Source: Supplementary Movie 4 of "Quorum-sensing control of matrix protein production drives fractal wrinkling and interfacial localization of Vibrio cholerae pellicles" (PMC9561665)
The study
The authors grow pellicles, which are communities of the bacterium Vibrio cholerae at a liquid-liquid interface, between LB growth medium and a mineral oil overlay at room temperature (20-21 °C). They test how extracellular matrix proteins and quorum-sensing regulators affect pellicle shape over time.

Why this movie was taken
It is a complementation test for one matrix protein, RbmA. The strain is a rugose (Rg, vpvC W240R) matrix-overproducing background with rbmA deleted, carrying a plasmid with arabinose-inducible rbmA. The inducer is 0.002% arabinose, which the text says was added at the start of the experiment. The view is a single panel from above, a focus projection taken with a camera. No fluorescent marker or dye is described, so colour is not a reporter. The printed clock runs from 23:00 h to 72:00 h over 50 frames, about 1 h apart. Scale bar 500 µm.

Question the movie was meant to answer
When rbmA is expressed from the plasmid in the deletion strain, how do the form and surface texture of the pellicle change over time, if at all?

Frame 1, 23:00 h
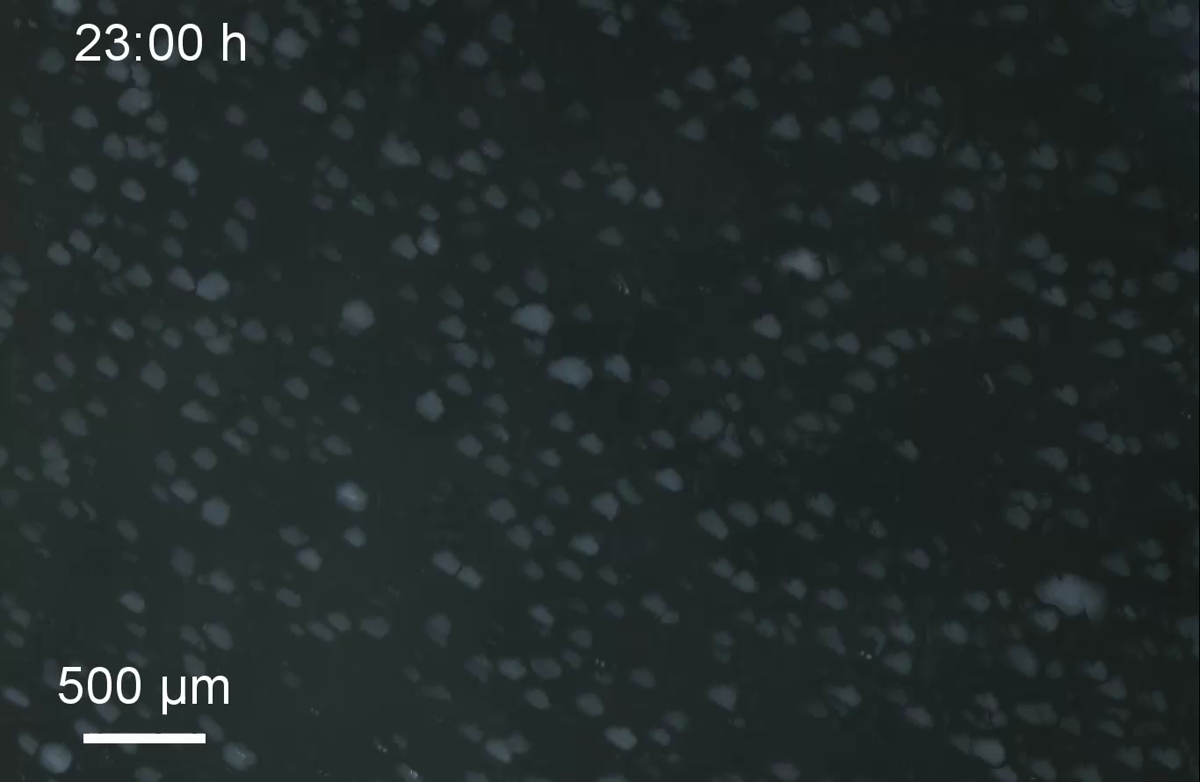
The community here is a Vibrio cholerae pellicle forming where LB meets mineral oil, built by cells that are locked into matrix production. From other work, the vpvC W240R mutation raises cyclic-di-GMP, which drives secretion of VPS polysaccharide and the proteins RbmA, RbmC and Bap1. RbmA ties neighbouring cells together through VPS, while Bap1 and RbmC mainly serve adhesion, and Bap1 also helps hold the film at the interface. A well-bonded sheet can store stress from growth and buckle into wrinkles, so cell-cell bonding should affect both form and texture. This strain lacks chromosomal rbmA and depends on the arabinose-induced plasmid copy, so the movie asks what form and texture a pellicle takes when RbmA is supplied this way.

At 23 h the bacteria have not yet made a continuous film. They live in hundreds of separate clusters, mostly about 50-150 µm across with a few reaching 200-250 µm, with dark gaps between them. Each cluster scatters light because it packs many cells and matrix, and the larger ones, generally brighter, are probably thicker. Each probably grew from one or a few founders, and the biggest, lobed ones may be merged neighbours. No wrinkles are visible; this frame alone cannot show whether RbmA is being made.

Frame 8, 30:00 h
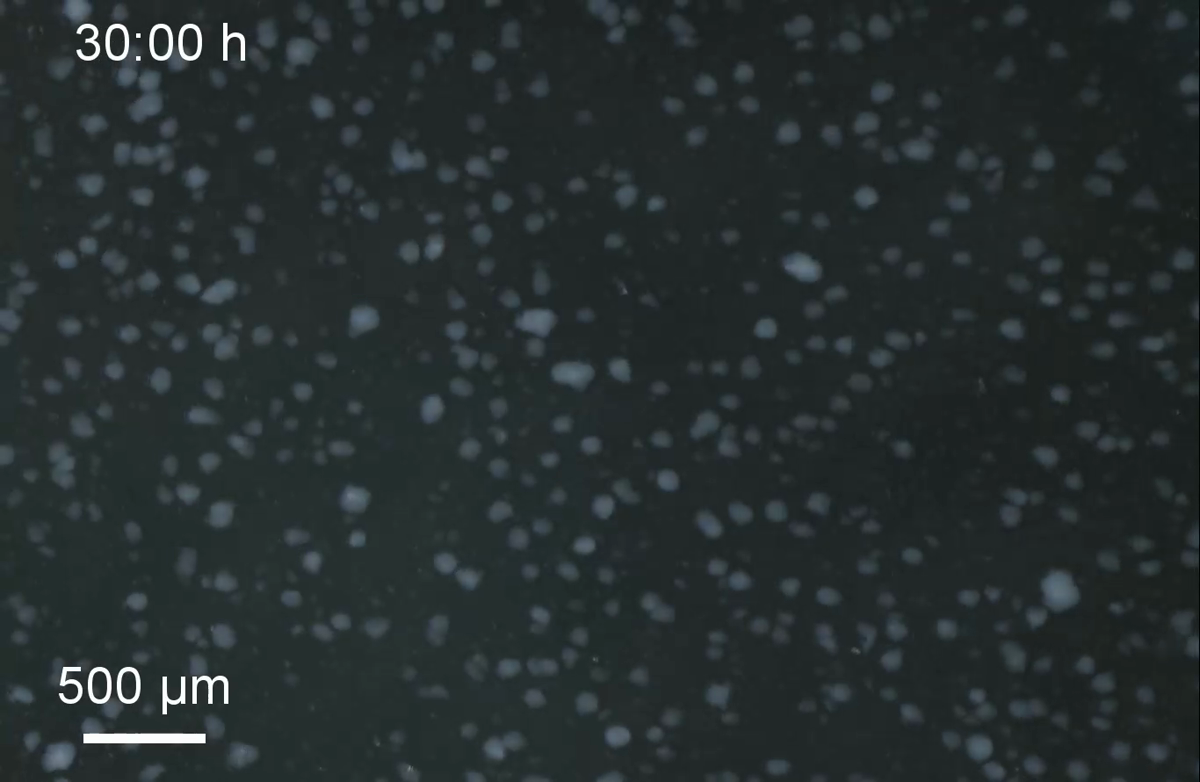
The clusters are still growing as separate communities, and the bacteria have not yet joined into a film. Nearly every cluster keeps its place among its neighbours over seven hours, so each is held at the interface, with little sign of drifting together or fusing. Clusters scatter gradually more light, both before and after 28 h, which suggests that cells and matrix are accumulating within them, perhaps mainly by thickening. That would fit daughter cells staying bonded in VPS-rich matrix, although these frames cannot separate RbmA's share from that of the other matrix components.

The clusters' abrupt change to smaller, rounder outlines between 27 and 28 h is most likely a refocus, since it occurs across the whole field at once; it should not be read as contraction. The earlier size estimates were therefore probably inflated by blur: most clusters are nearer 40-100 µm, with the largest about 150-180 µm. No wrinkles are visible, as expected without a continuous sheet to carry compressive stress.

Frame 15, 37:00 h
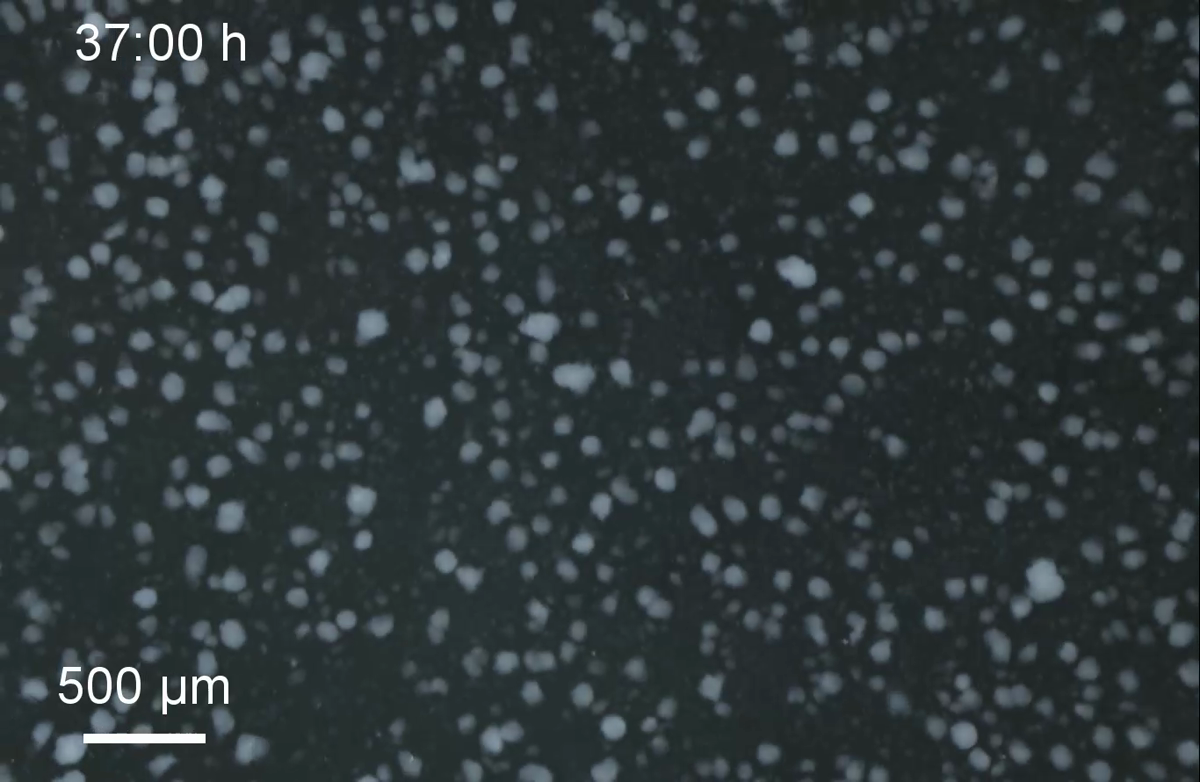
The bacteria are still building separate clusters, and growth within them is now more obvious. Established clusters scatter light more strongly, most clearly between 33 and 35 h and then more slowly to 37 h, while the gaps stay dark, so a rise in overall brightness does not easily explain it. Outlines widen only slightly, supporting the earlier idea that cells and matrix accumulate mainly as thickness. Many small, faint clusters now show in the gaps. They are probably late founders or slow-growing groups reaching a detectable density, though sharper focus may help reveal them.

Clusters shift gradually toward the field centre, by about 65 µm near the edges, yet keep their relative arrangement. This nearly uniform convergence of about 3% could be the interface receding from the camera, so it is not firm evidence of cluster-to-cluster pulling. Close neighbours still mostly remain distinct. There is no continuous sheet and no wrinkling, so RbmA's effect on pellicle texture cannot yet be judged.

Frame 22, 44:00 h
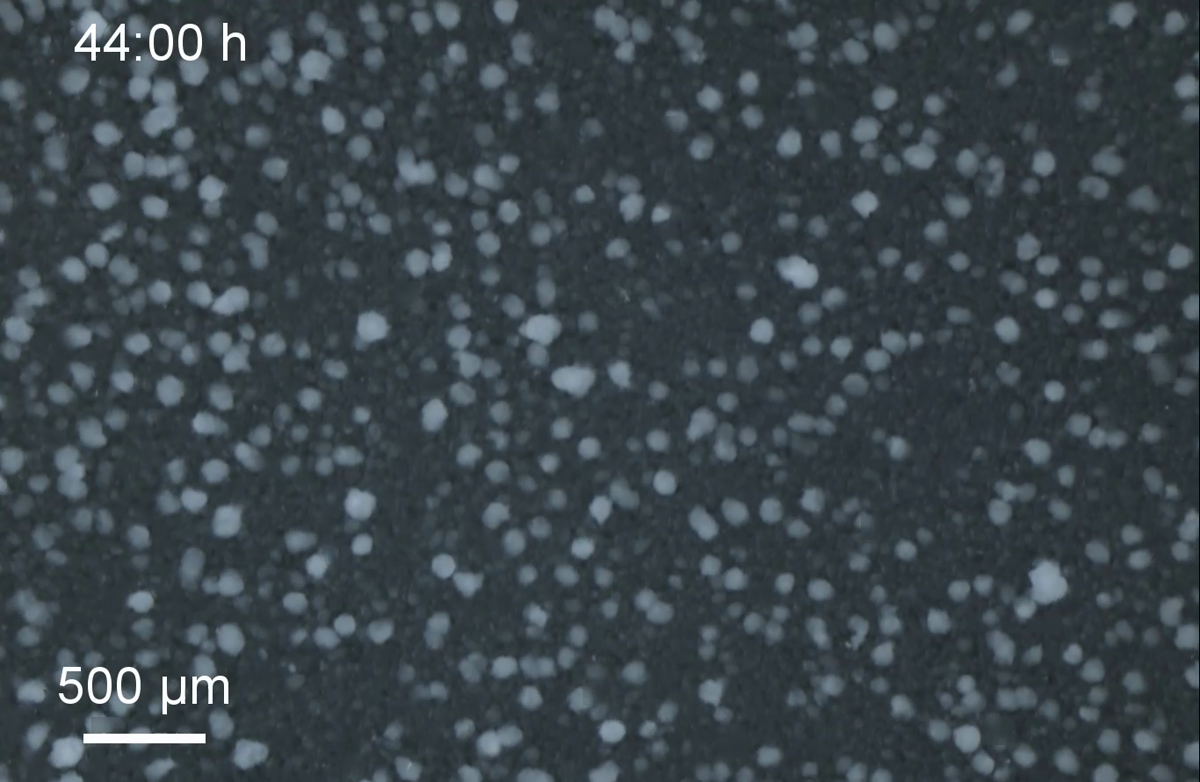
Bacteria now appear to be colonising the space between the established clusters, a step toward a continuous film. From about 39 h the dark gaps gain many small, faint patches, and by 44 h these merge visually into a finely granular, light-scattering background. Late-founding groups and their matrix are probably spreading into a thin layer at the interface, as in the published rugose parent, where a thinner second layer fills the spaces between founder microcolonies (PMC8157956). Planktonic cells clouding the LB below, or a drift in illumination, could add to the haze, but would less readily explain the grain.

The large clusters widen only a little, by roughly 5% from 39 h, and stay distinct, so most of the visible gain is now between them. They remain as islands that are probably thicker than the layer around them.

The slow convergence of clusters stops at about 39 h and reverses. They then move apart nearly uniformly, slowly at first and at about 0.6% per hour by 43-44 h, about 1.6% in all. The reversal comes as the gaps fill, so a film beginning to expand is a good candidate, though a change in interface height could look the same here. No wrinkles are visible, so RbmA's contribution to texture remains untested.

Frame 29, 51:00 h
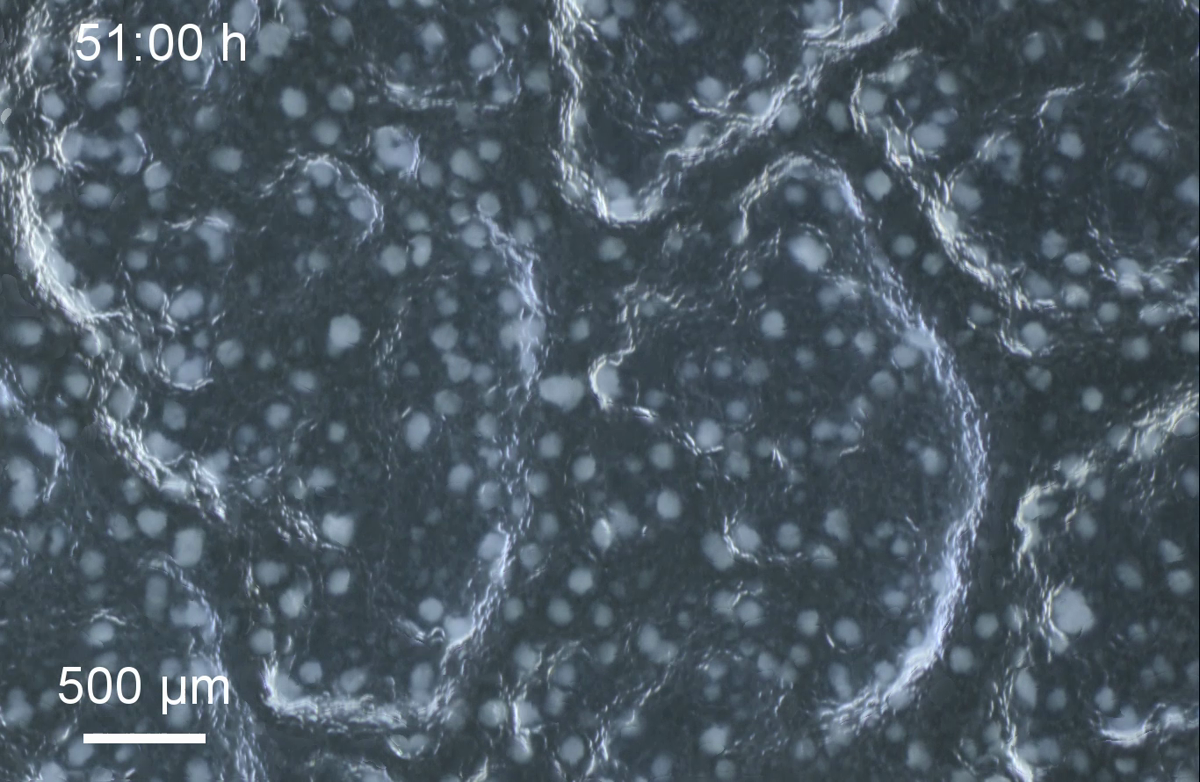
The pellicle now spreads as a continuous sheet and then buckles out of plane. From 44 to 47 h the clusters move apart faster and faster, reaching almost 2% per hour, while the clusters themselves widen less (about 2% against 4% in spacing). The film between them is therefore probably expanding, although some change in interface height cannot be excluded.

The film is still nearly smooth at 47 h. At 48 h the first short, fine creases appear at scattered spots, many at cluster edges. By 49 h they cover most of the field, and by 51 h they strengthen and link into curved ridges, some over 2 mm long. Ridge slopes catch light while the ground between stays fairly flat, so relief is concentrated along these bands.

Cells probably kept adding biomass and matrix until compression passed the film's buckling threshold. In the rugose parent seeded sparsely, large microcolonies likewise give curved ridges without a first stage of parallel wrinkles, and ridges are pinned at microcolony edges (PMC8157956). The clusters here persist as embedded islands, with some creases skirting them.

Buckling shows that a cohesive layer fills the gaps, not planktonic haze alone. It does not by itself report RbmA: the deletion strain's pellicle, in a companion movie, also becomes a continuous sheet that buckles by about 53-54 h, but into smooth undulations 1-2 mm apart. The fine creasing here is the more telling difference, as far as the two movies' different magnifications allow.

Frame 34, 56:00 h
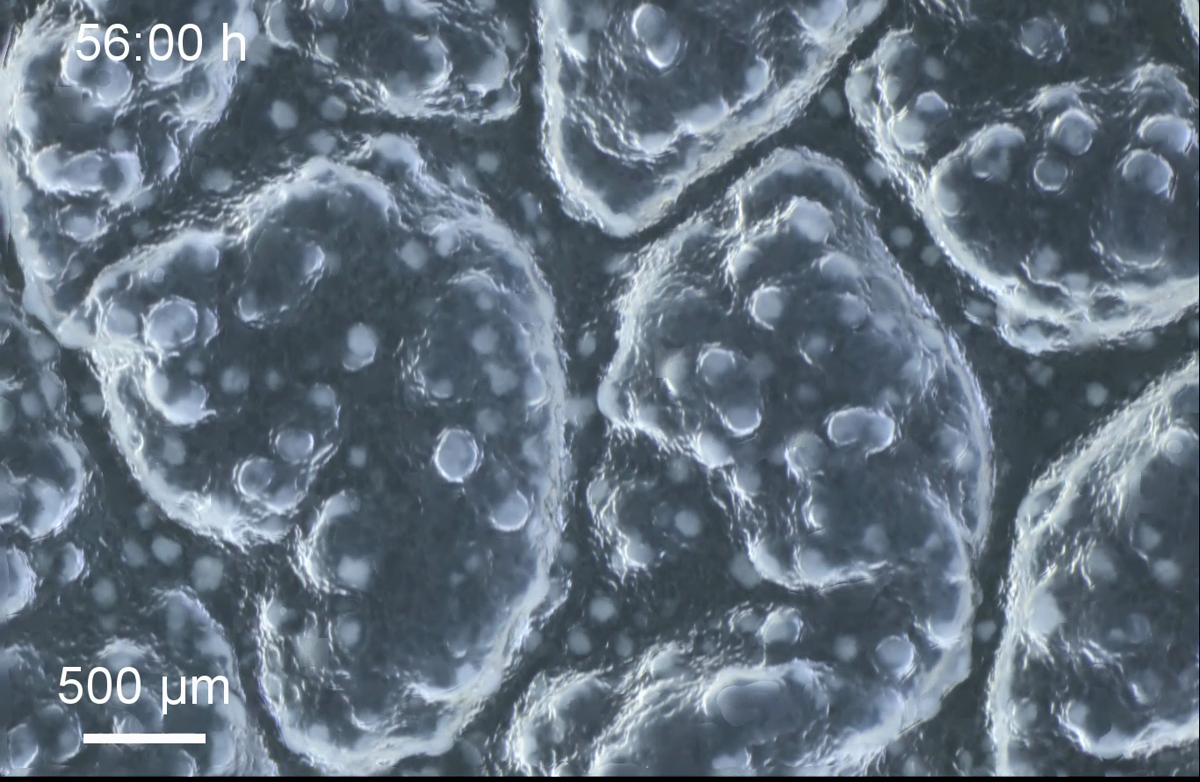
The film is now turning stored compression into relief at several scales while its domains spread. By 53 h most of the curved bands have linked into outlines around domains roughly 1.5-2.5 mm across, and they steepen through 56 h. The bands now look like the sloping margins of broad domains, which may bulge toward oil or medium; this top view cannot say which.

Clusters inside the domains move apart while the field as a whole has almost stopped stretching by 56 h. The two largest domains each gain about 25% in projected area between 51 and 56 h, nearly 5% per hour, and their advancing margins narrow the flat lanes between them. Continued growth within the domains probably supplies this area, perhaps with film drawn up from the lanes.

Within the domains, many clusters gain sharp rims from about 52 h and become small domes, while clusters in the lanes stay largely unrimmed. Their thickness probably makes them sites of local, secondary buckling. Fine creases persist on the margins. Such layered texture needs a film cohesive enough to transmit stress. The rimmed clusters and fine creases are absent from the smooth, broad undulations of the deletion strain in the companion movie, which fits a contribution from induced RbmA without measuring it.

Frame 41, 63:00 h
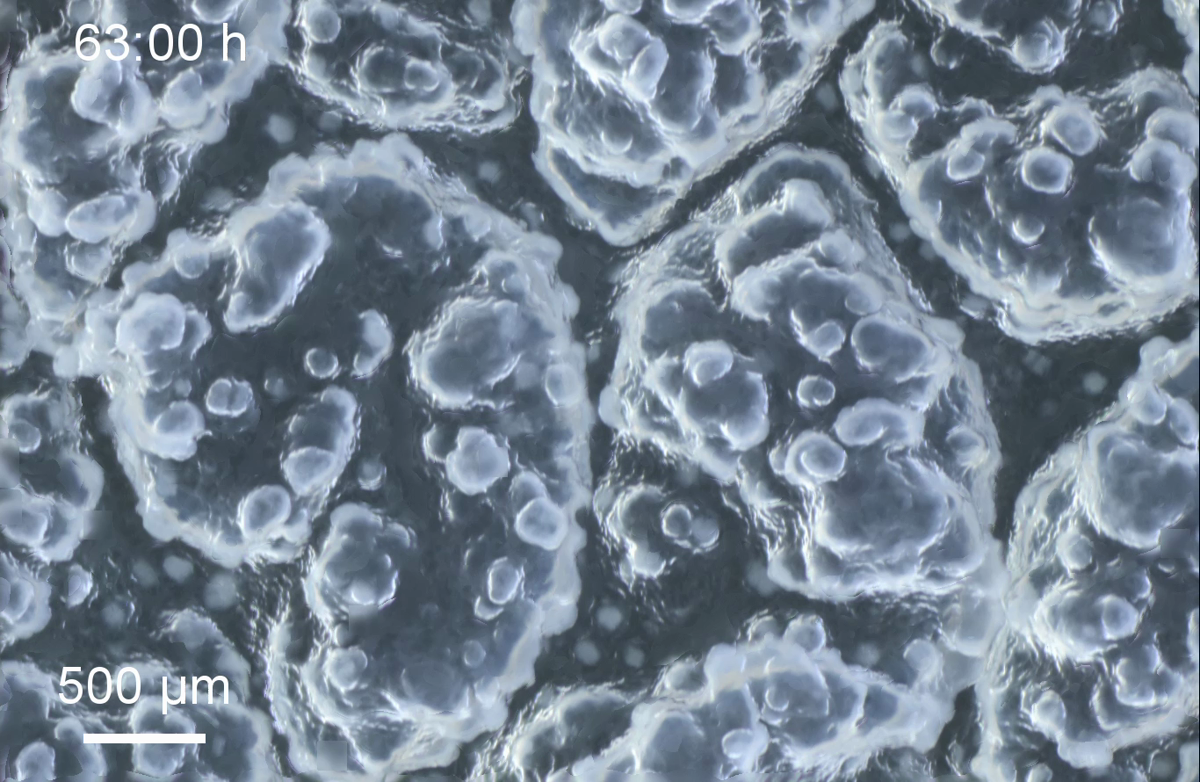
The film keeps buckling, but new relief now forms mostly inside the existing domains rather than as new domains. Many embedded clusters that were faint patches at 56 h gain rims between about 58 and 61 h and rise as separate domes. Established domes widen, the largest to about 500 µm, and some become lobed or creased by 62-63 h. Domain margins also turn scalloped as small rounded bulges replace part of the fine creasing.

Continued growth in a confined film is probably relieved locally, with cluster-rich spots adding area faster or bending more easily. Most lane clusters stay flat, so compression or local growth is probably uneven.

The domains go on spreading, but the spread is slowing. In the largest domain, film on opposite sides moves apart and its projected area grows by about 20% over the seven hours, from about 4.5% per hour at first to about 2% per hour by 60-63 h. One margin advances by about 100 µm while the opposite side moves the other way, so this is true widening and not a shift of the whole domain. Neighbouring domains meet across one lane by about 61 h, and elsewhere margins narrow the lanes, perhaps covering or drawing in lane film. Crowding between neighbours may be what slows the spread. The domes-within-domains texture remains consistent with an RbmA-bonded film, without proving it.

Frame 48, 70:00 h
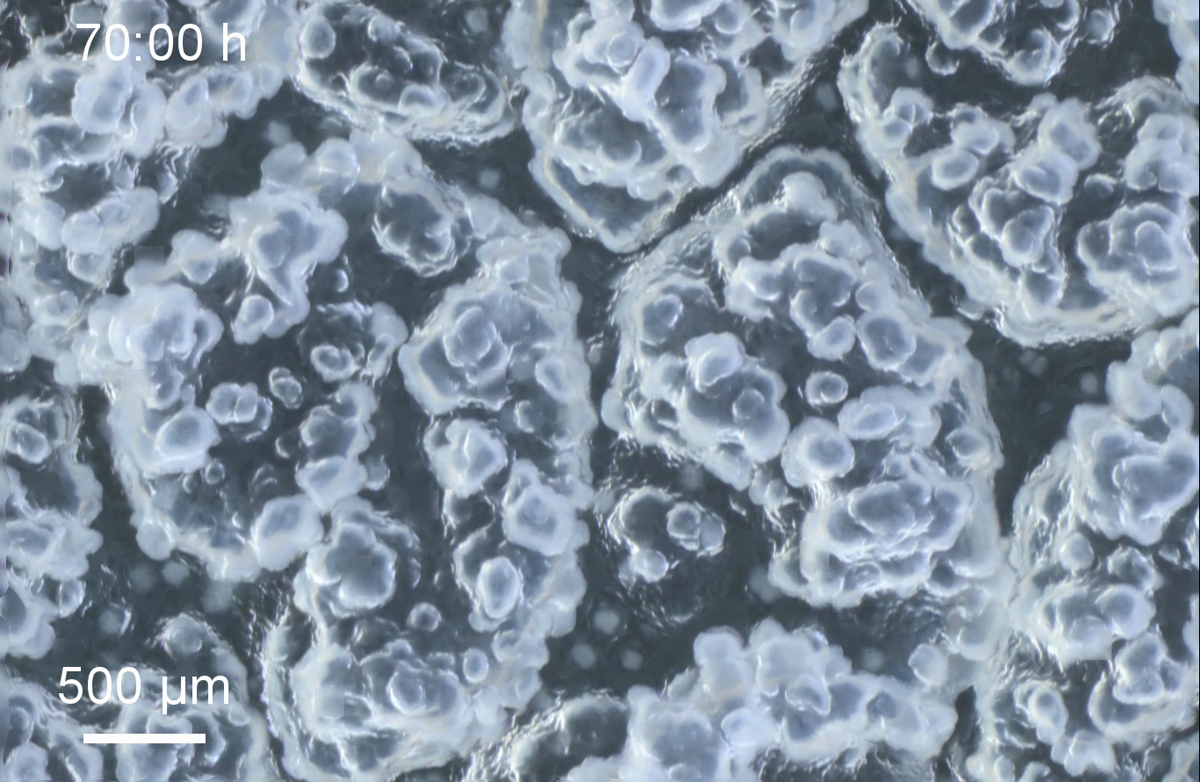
The film is now buckling on top of its own buckles, while the domain framework stays put. Domain outlines and the lanes between them barely move, and the largest domain's spread falls to about 0.5% of its area per hour by 63-66 h and then stops. New film area is therefore being taken up as relief inside the domains. Early changes are modest. By 67 h, broad domes with fairly smooth faces have split into several lobes, a rimmed secondary dome about 400 µm wide has risen from the largest domain's bare floor, and another group is emerging at its lower end. From 67 to 70 h, tiny domes appear on the remaining floor, neighbouring domes press together, and margins swell into rounded lobes.

Continued growth probably compresses each curved, attached patch until it buckles again at a shorter scale. In the rugose parent, too, finer and finer wrinkles follow the first ridges (PMC8157956). Most lane film stays flat, its clusters unrimmed, perhaps because it grows more slowly or is stretched by adjoining folds. The domes keep their sheet-like continuity without visible tearing. That shows a cohesive film, though matrix composition is not seen here.

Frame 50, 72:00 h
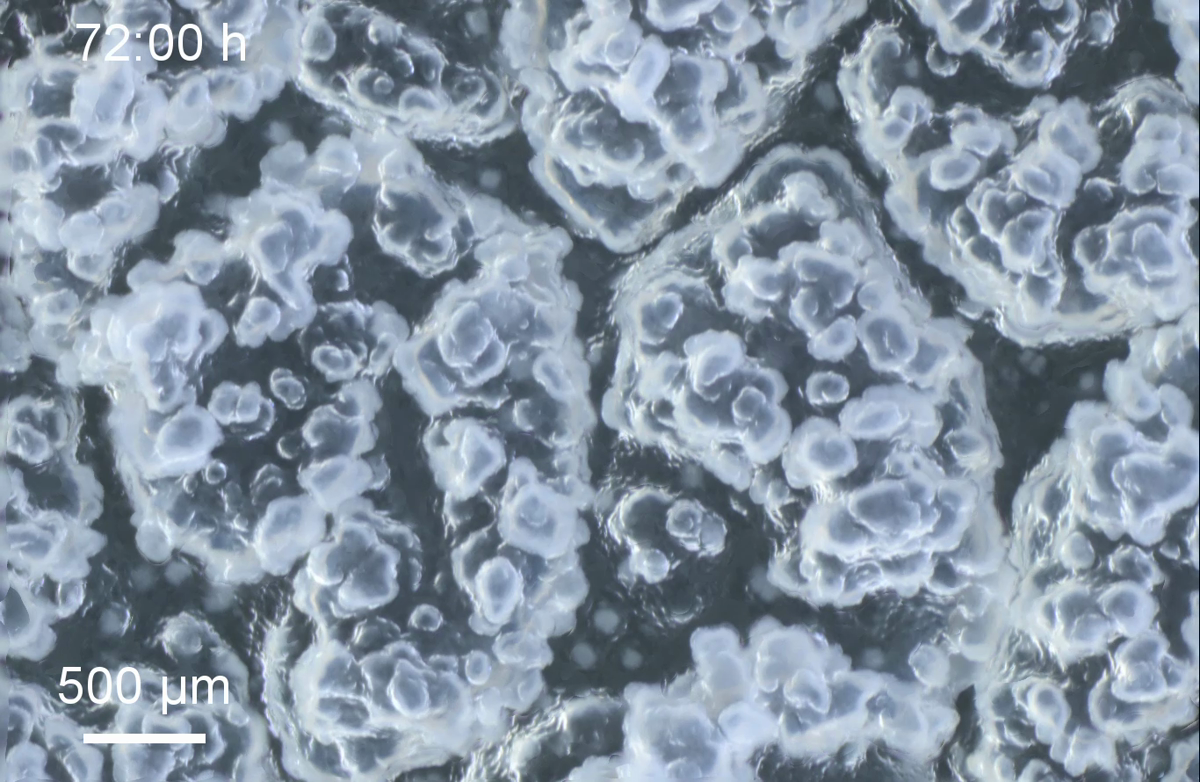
The pellicle keeps its architecture over these last two hours, with only small additions to its finest relief. Domain outlines, lanes and most large domes hold their places. On the largest domain's floor, the tiny domes that rose by 70 h become slightly better defined, and a few neighbouring domes swell a little and press closer. Growth has therefore probably slowed or is being absorbed in small folds, though two hours is too short to call this a final steady state. Lane film still stays mostly flat, with unrimmed clusters, so compression remains uneven.

Across the movie, the bacteria went from separate clusters to a smooth, expanding film, then to a sheet that buckled from about 48 h and developed domes upon domes without visible tearing. This sequence resembles the published rugose parent, which passes from microcolonies through curved ridges to ever finer wrinkles (PMC8157956). The deletion strain in the companion movie also forms an untorn, buckling sheet, but with smooth folds millimetres apart and no fine relief at 72 h or even at 124 h. So it is the fine, cluster-based texture, more than cohesion as such, that fits restored RbmA function. A matched movie of the deletion strain with arabinose but without rbmA would make this firm.

